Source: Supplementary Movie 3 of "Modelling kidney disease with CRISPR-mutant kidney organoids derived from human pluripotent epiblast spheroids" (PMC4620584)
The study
The authors grow human pluripotent stem cells as spheroids between two layers of dilute Matrigel, differentiate them with the GSK3β inhibitor CHIR99021 into adherent cultures containing kidney tubular organoids, and use CRISPR/Cas9 to knock out chosen genes, including PKD1 or PKD2, in H9 embryonic stem cells.

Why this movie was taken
It follows tubular cells in a long-term culture. The text cites it for the PKD-mutant cultures; the caption does not state the genotype or whether PKD1 or PKD2 is mutated. It is a single greyscale panel that appears to be transmitted light, with no fluorescent marker. Red labels give the day; day 1 is day 19 of the whole culture. The last frame reads "day 16 top"; "top" is not explained and may mean a different focal level. There are 16 frames, labelled day 1 at the start and day 16 at the end. No scale bar is visible in the frames shown.

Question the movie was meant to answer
How, if at all, do the form and arrangement of the tubular cells in this field change over about two weeks?

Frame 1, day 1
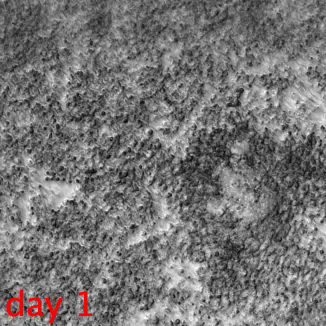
This is an adherent kidney culture grown from human pluripotent stem cells. CHIR99021 inhibits GSK3β and so activates Wnt signalling, pushing the epiblast-like spheroids toward mesoderm, from which nephron-like structures form. In a healthy tubule, polarised epithelial cells seal around a lumen, anchor to a basement membrane and move ions and water across the wall. Polycystin-1 and polycystin-2, encoded by PKD1 and PKD2, act together in part at the primary cilium; in kidneys that lose them, tubules widen into fluid-filled cysts. The film tests whether tubular cells in such a culture reorganise over two weeks, though this field's genotype is not given.

At day 19 of culture, the cells form a crowded, probably multilayered carpet, packed so tightly that individual borders are mostly lost. Small rounded bodies stud it, which could be cells bulging from the surface or dying cells and debris. A few smooth gaps with sharp edges interrupt the carpet, one lined by a row of round bodies; these look like thinly covered substrate rather than lumens. A denser zone surrounds a paler patch, possibly tissue piled up around an organoid. No tubule outline or distended cyst is clear, so this is a compact starting state without evident fluid accumulation.

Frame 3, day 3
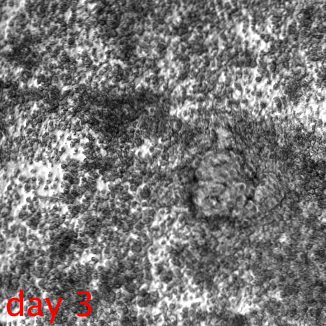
An organoid-like epithelial structure is becoming distinct from the carpet, which supports the earlier guess that the pale patch with its dense surround marked an organoid. On day 1 the patch was diffuse; by day 2 it had a smooth oval edge along part of its border, and by day 3 it is a rounded, lobed body with curved internal contours and a dark rim. Those contours could be folded tubule walls packed together. Epithelial cells that tighten their junctions and lie on a basement membrane would separate from the looser stroma this way, but focus and contrast differ between days, so part of the change may be an existing structure coming into view.

The body has not clearly enlarged, and no clear, fluid-filled lumen is visible, so nothing yet indicates cyst formation. Elsewhere, individual round cells stand out, and the formerly bare gap region now contains scattered ones; they may have moved in or simply come into focus.

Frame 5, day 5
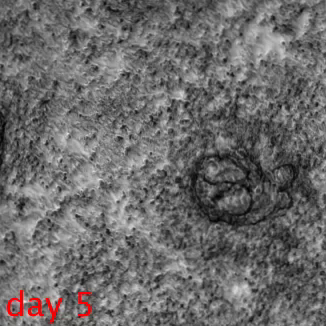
The organoid's epithelium is now organised into folded, sharply bounded segments, which strengthens the earlier reading of tubule walls packed together. By day 4 dark walls divide the body into compartments, and by day 5 a double-contoured outer wall encloses two of them, while the side lobe has split into a small round loop and a lower lobe. A tubule that lengthens or bends within confining stroma would coil this way, and polarised cells on a basement membrane would give such clean edges. Imaging contrast changed after day 3, so some of this sharpness may be optical, but the redrawn walls between days 4 and 5 suggest real remodelling.

The compartments look textured rather than clear and the overall footprint has grown by no more than about a quarter since day 3, so these could be narrow lumens or tubule loops, without evidence of cystic swelling. The surrounding carpet looks streakier, probably from elongated stromal cells, and a dark curved edge at the field's margin may be a second organoid.

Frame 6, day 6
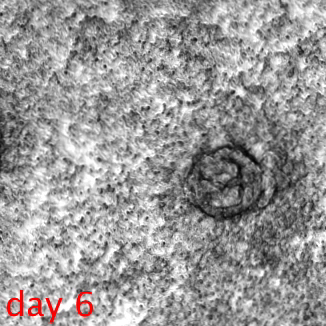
The organoid is probably rounding up and still remodelling its folds rather than filling with fluid. Its main body has become nearly circular inside a continuous dark rim without getting smaller, while the two inner compartments persist but look smaller, with a more bent wall between them. The band between those compartments and the rim is broader and now contains short, pale segments. This would fit a tubule coiling around the earlier folds, or an epithelial wall that has thickened or tilted; tension in the epithelium and surrounding stroma could round the whole body.

The small side loop seen on day 5 no longer has a sharp outline, and a narrow crescent-shaped segment lies against the body instead. The loop may have been drawn in and flattened, but a shift in focal level could also hide it, so its loss is uncertain. The total footprint has not grown and the interior stays textured, so there is still no sign of cystic expansion.

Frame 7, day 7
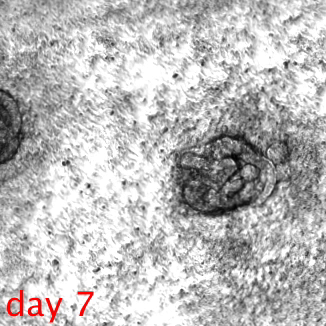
The organoid's epithelium is probably folding further: the two inner compartments of day 6 have given way to several smaller rounded and elongated segments, separated by dark walls that branch from the middle of the body. A tubule lengthening in a confined space would buckle into more turns and show as more cut profiles, although a different focal level through the same coil could look similar. The body is no longer circular but bulges away from the crescent, so its round form did not last. The crescent now has a thin, sharp outer edge, perhaps a flattened tubule segment or epithelial sheet. A small round body sits where the side loop was, so that loop may have been out of focus rather than drawn in.

At the field's margin, a second organoid now shows a smooth rim around a dark core. Because the first organoid has not shifted with it, simple stage drift is unlikely; it may have grown, moved or come into focus. The first organoid's footprint is only slightly larger and its segments remain textured, so cystic swelling is still not evident.

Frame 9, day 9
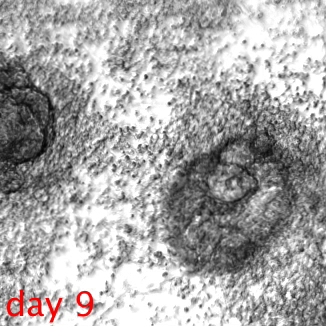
The organoid has broadened sharply for the first time, mostly between days 8 and 9. On day 8 it is stretched obliquely, with a rounded knot of folded segments at its centre; by day 9 its footprint is roughly twice that of day 7. The expansion is lopsided, leaving the knot near one side as an oval with a crisp wall around a small ring, perhaps a tubule cut across a narrow lumen. The knot itself does not enlarge, so growth belongs to the tissue around it. In related organoids, time-lapse showed cysts forming from the outer epithelium while internal tubules stayed anchored (PMC9789147), and the same division may be starting here.

Cell division alone would struggle to double the area so quickly, so spreading, flattening or fluid-driven swelling probably contributes. The new territory is dark, textured and blurred at its edge, which favours thick cellular tissue over a clear cyst, though part may be deeper tissue out of focus.

The second organoid reaches further into the field while the first organoid's knot hardly shifts. Its curved edge keeps the same radius, so it has probably moved inward as a whole rather than grown. Its double-edged wall and new lobes suggest similar remodelling.

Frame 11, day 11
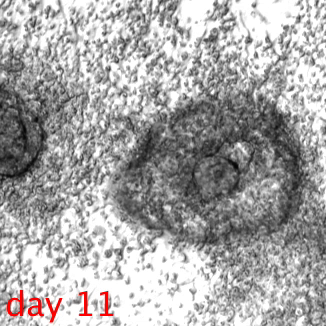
The organoid is still enlarging, more gradually than between days 8 and 9, and it may now be inflating into a thin-walled sac. Its footprint has grown by very roughly half since day 9, with a thin, smooth, translucent margin appearing on the side facing the sparse carpet by day 10. By day 11 it bulges toward the second organoid while its lower edge has drawn back, so it has also changed shape. Fluid drawn across a sealed outer epithelium could stretch its wall this way; the grainy interior might then be wall cells or stroma seen face-on. In PKD-mutant organoids of this kind the cyst epithelium was later found to face outward and absorb glucose from the medium, with water following into the cyst (PMC9789147), but nothing here reports the direction of transport. This weakens the day 9 preference for thick tissue, although a spreading cell sheet remains possible and no clear lumen is visible.

The central knot stays about the same size but becomes a rounder, sharp-walled body beside a second, paler rounded profile. Both are perhaps turns of a tubule enclosed within or beneath the expanding epithelium. The second organoid reaches no further inward, and sits slightly farther out than on day 10, so its advance has not continued.

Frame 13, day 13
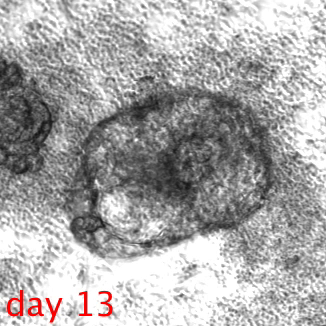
The organoid now looks more like a walled, partly fluid-filled sac, which strengthens the inflation idea from day 11. On day 12 its side facing the sparse carpet pushes out into folded, translucent lobes. By day 13 a smooth, nearly continuous wall encloses that region, with a bright, clearer pocket just inside. An epithelium that seals its junctions and moves solute and water into the enclosed space, by absorption or secretion depending on which way its cells face, would stretch and smooth its wall this way, although the grainy interior means a single open lumen is not established. The footprint grows only modestly, perhaps by a quarter, so this is more reshaping than rapid expansion.

A small looped body is fixed to the wall, probably a tubule segment outside the sac. The central knot, sharp on day 12, blurs while the wall sharpens and the carpet softens, so the focus probably sits higher and the organoid may rise as a dome. The second organoid shows new lobes and the gap between the two narrows from both sides, which simple drift cannot explain. Cystic swelling is now plausible, but the genotype remains unknown.

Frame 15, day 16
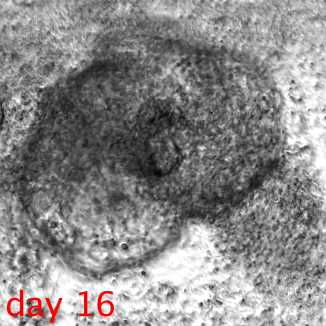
The organoid is expanding quickly again, probably by accumulating fluid while its wall cells stretch or divide. Its footprint grows by roughly a third from day 13 to day 14, then by about another third over the two days to day 16, nearly doubling overall. On day 14 the clear pocket widens into a broad pale area under a curved wall; by day 16 that region is a rounded lobe bulging over the sparse carpet, set off by a notch. The denser part expands too: its margins now lie roughly a third farther from the central knot, so the whole body is enlarging rather than the pale lobe alone. Such an outline fits a pressurised sac yielding where stroma resists least. The lobe becomes grainier, with small round bodies that may be cells on its wall or shed debris, so an open lumen remains unproven.

The knot persists as a small ring, perhaps a tubule infold that did not dilate. The wall loop is no longer clearly identifiable. The second organoid nearly leaves the field; because the knot shifts the same way, reframing may explain this, rather than retreat.

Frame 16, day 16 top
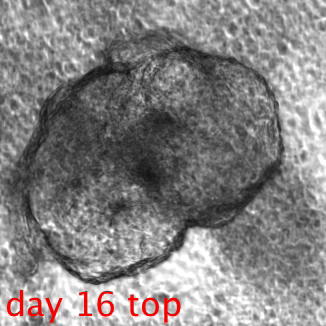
The organoid has not detectably changed in size here; this second day 16 view probably focuses higher and shows that the tissue stands above the carpet as a raised sac. Its outline and notch match the previous view, but the wall is now crisp around nearly the whole body while the carpet cells blur, supporting the dome proposed on day 13. The wall encloses the denser territory as well as the pale lobe, so both belong to one raised body.

The wall looks layered, with wavy strands that could be flattened epithelium together with stretched stromal cells. The ring fades to dark smudges and the round bodies disappear, placing both lower down, perhaps near the base, as expected if undilated tubules stay anchored there. A small rounded body lies just outside the wall, near where the tubule loop sat on day 13, and may be that loop. Fluid pressure remains the likeliest cause of the smooth, bulging form, and cystic dilation is well supported by shape. The grainy interior leaves an open lumen unproven but does not argue against one: the PKD2-knockout cyst in the study's Movie 2 has a similarly smooth edge and grainy face above a blurred carpet. Without genotype or a control, PKD loss cannot be inferred.

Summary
Kidney tubules are sealed, polarised epithelial tubes. Wall growth, fluid movement across the epithelium, and resistance from matrix and stroma together set their shape. On day 1 the culture is a dense carpet without a clear tubule outline. By days 3 to 5 a compact organoid emerges, its folded segments probably tubule loops, though focus affects how sharply they appear. Through day 7 the folds rearrange with little net growth. Between days 8 and 9 the footprint roughly doubles while a central knot of folds stays the same size. It then enlarges more gradually to day 13, when a smooth wall encloses a paler pocket. It nearly doubles again by day 16, when the "top" view shows a crisp-walled, two-lobed sac apparently standing above the carpet. Fluid gathering inside a sealed epithelium, with wall cells stretching or dividing, is the likeliest driver. Cysts in kidneys are often attributed to chloride secretion (PMC7455562), but in PKD-mutant organoids the cyst wall was later found to face outward and fill by absorbing glucose and fluid from the medium (PMC9789147). Neither fluid movement, cell polarity nor cell division was visible here, and the grainy interior leaves a single open lumen unproven.

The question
The movie answers this partly. The form changes clearly: a folded, compact organoid (day 5) broadens (day 9), becomes a walled sac (day 13), and ends as a large, raised, two-lobed body (day 16 and "day 16 top"), with roughly eight times the day 5 footprint. That figure assumes constant magnification, which cannot be checked without a scale bar. The arrangement of individual tubular cells is not resolved: no marker separates epithelium from stroma, and focus changes between days. Cystic dilation fits the shape well, and the end state resembles the PKD2-knockout cyst of the study's Movie 2. Movie 1 shows folded, compact tubules but ends at culture day 17, before this film begins, so it is no age-matched control. One sac of unstated genotype cannot show that losing PKD1 or PKD2 caused it.

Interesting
Neighbouring organoids diverge. From day 9 to day 13 the second organoid stays folded, and its visible curved edge does not widen, while the first roughly doubles its footprint. Local adhesion, tubule type or sealing may therefore gate swelling; release from the substratum was reported to let the outer epithelium envelop an organoid and form cysts (PMC9789147). I am moderately sure of the difference, although part of the second lies outside the field. Tracking many organoids of known genotype, then staining segment and junction markers, would test it.

A small ring near the centre persists from day 9 to day 16 without dilating. In related organoids, internal tubules are infolds of the outer epithelium that stay anchored while the outer layer balloons (PMC9789147), and this ring may be one. Its identity is uncertain; confocal sections with cilia and tight-junction stains, and dextran injected into the sac, would show which way the wall faces and whether the lumens connect.

The day 16 sac bulges over sparse carpet, with a notch beside denser tissue. Stroma may restrain a pressurised wall, or two compartments may have met. This is a guess; puncturing the sac or softening the stroma would help separate these, and blocking glucose uptake or chloride secretion would test how it fills.

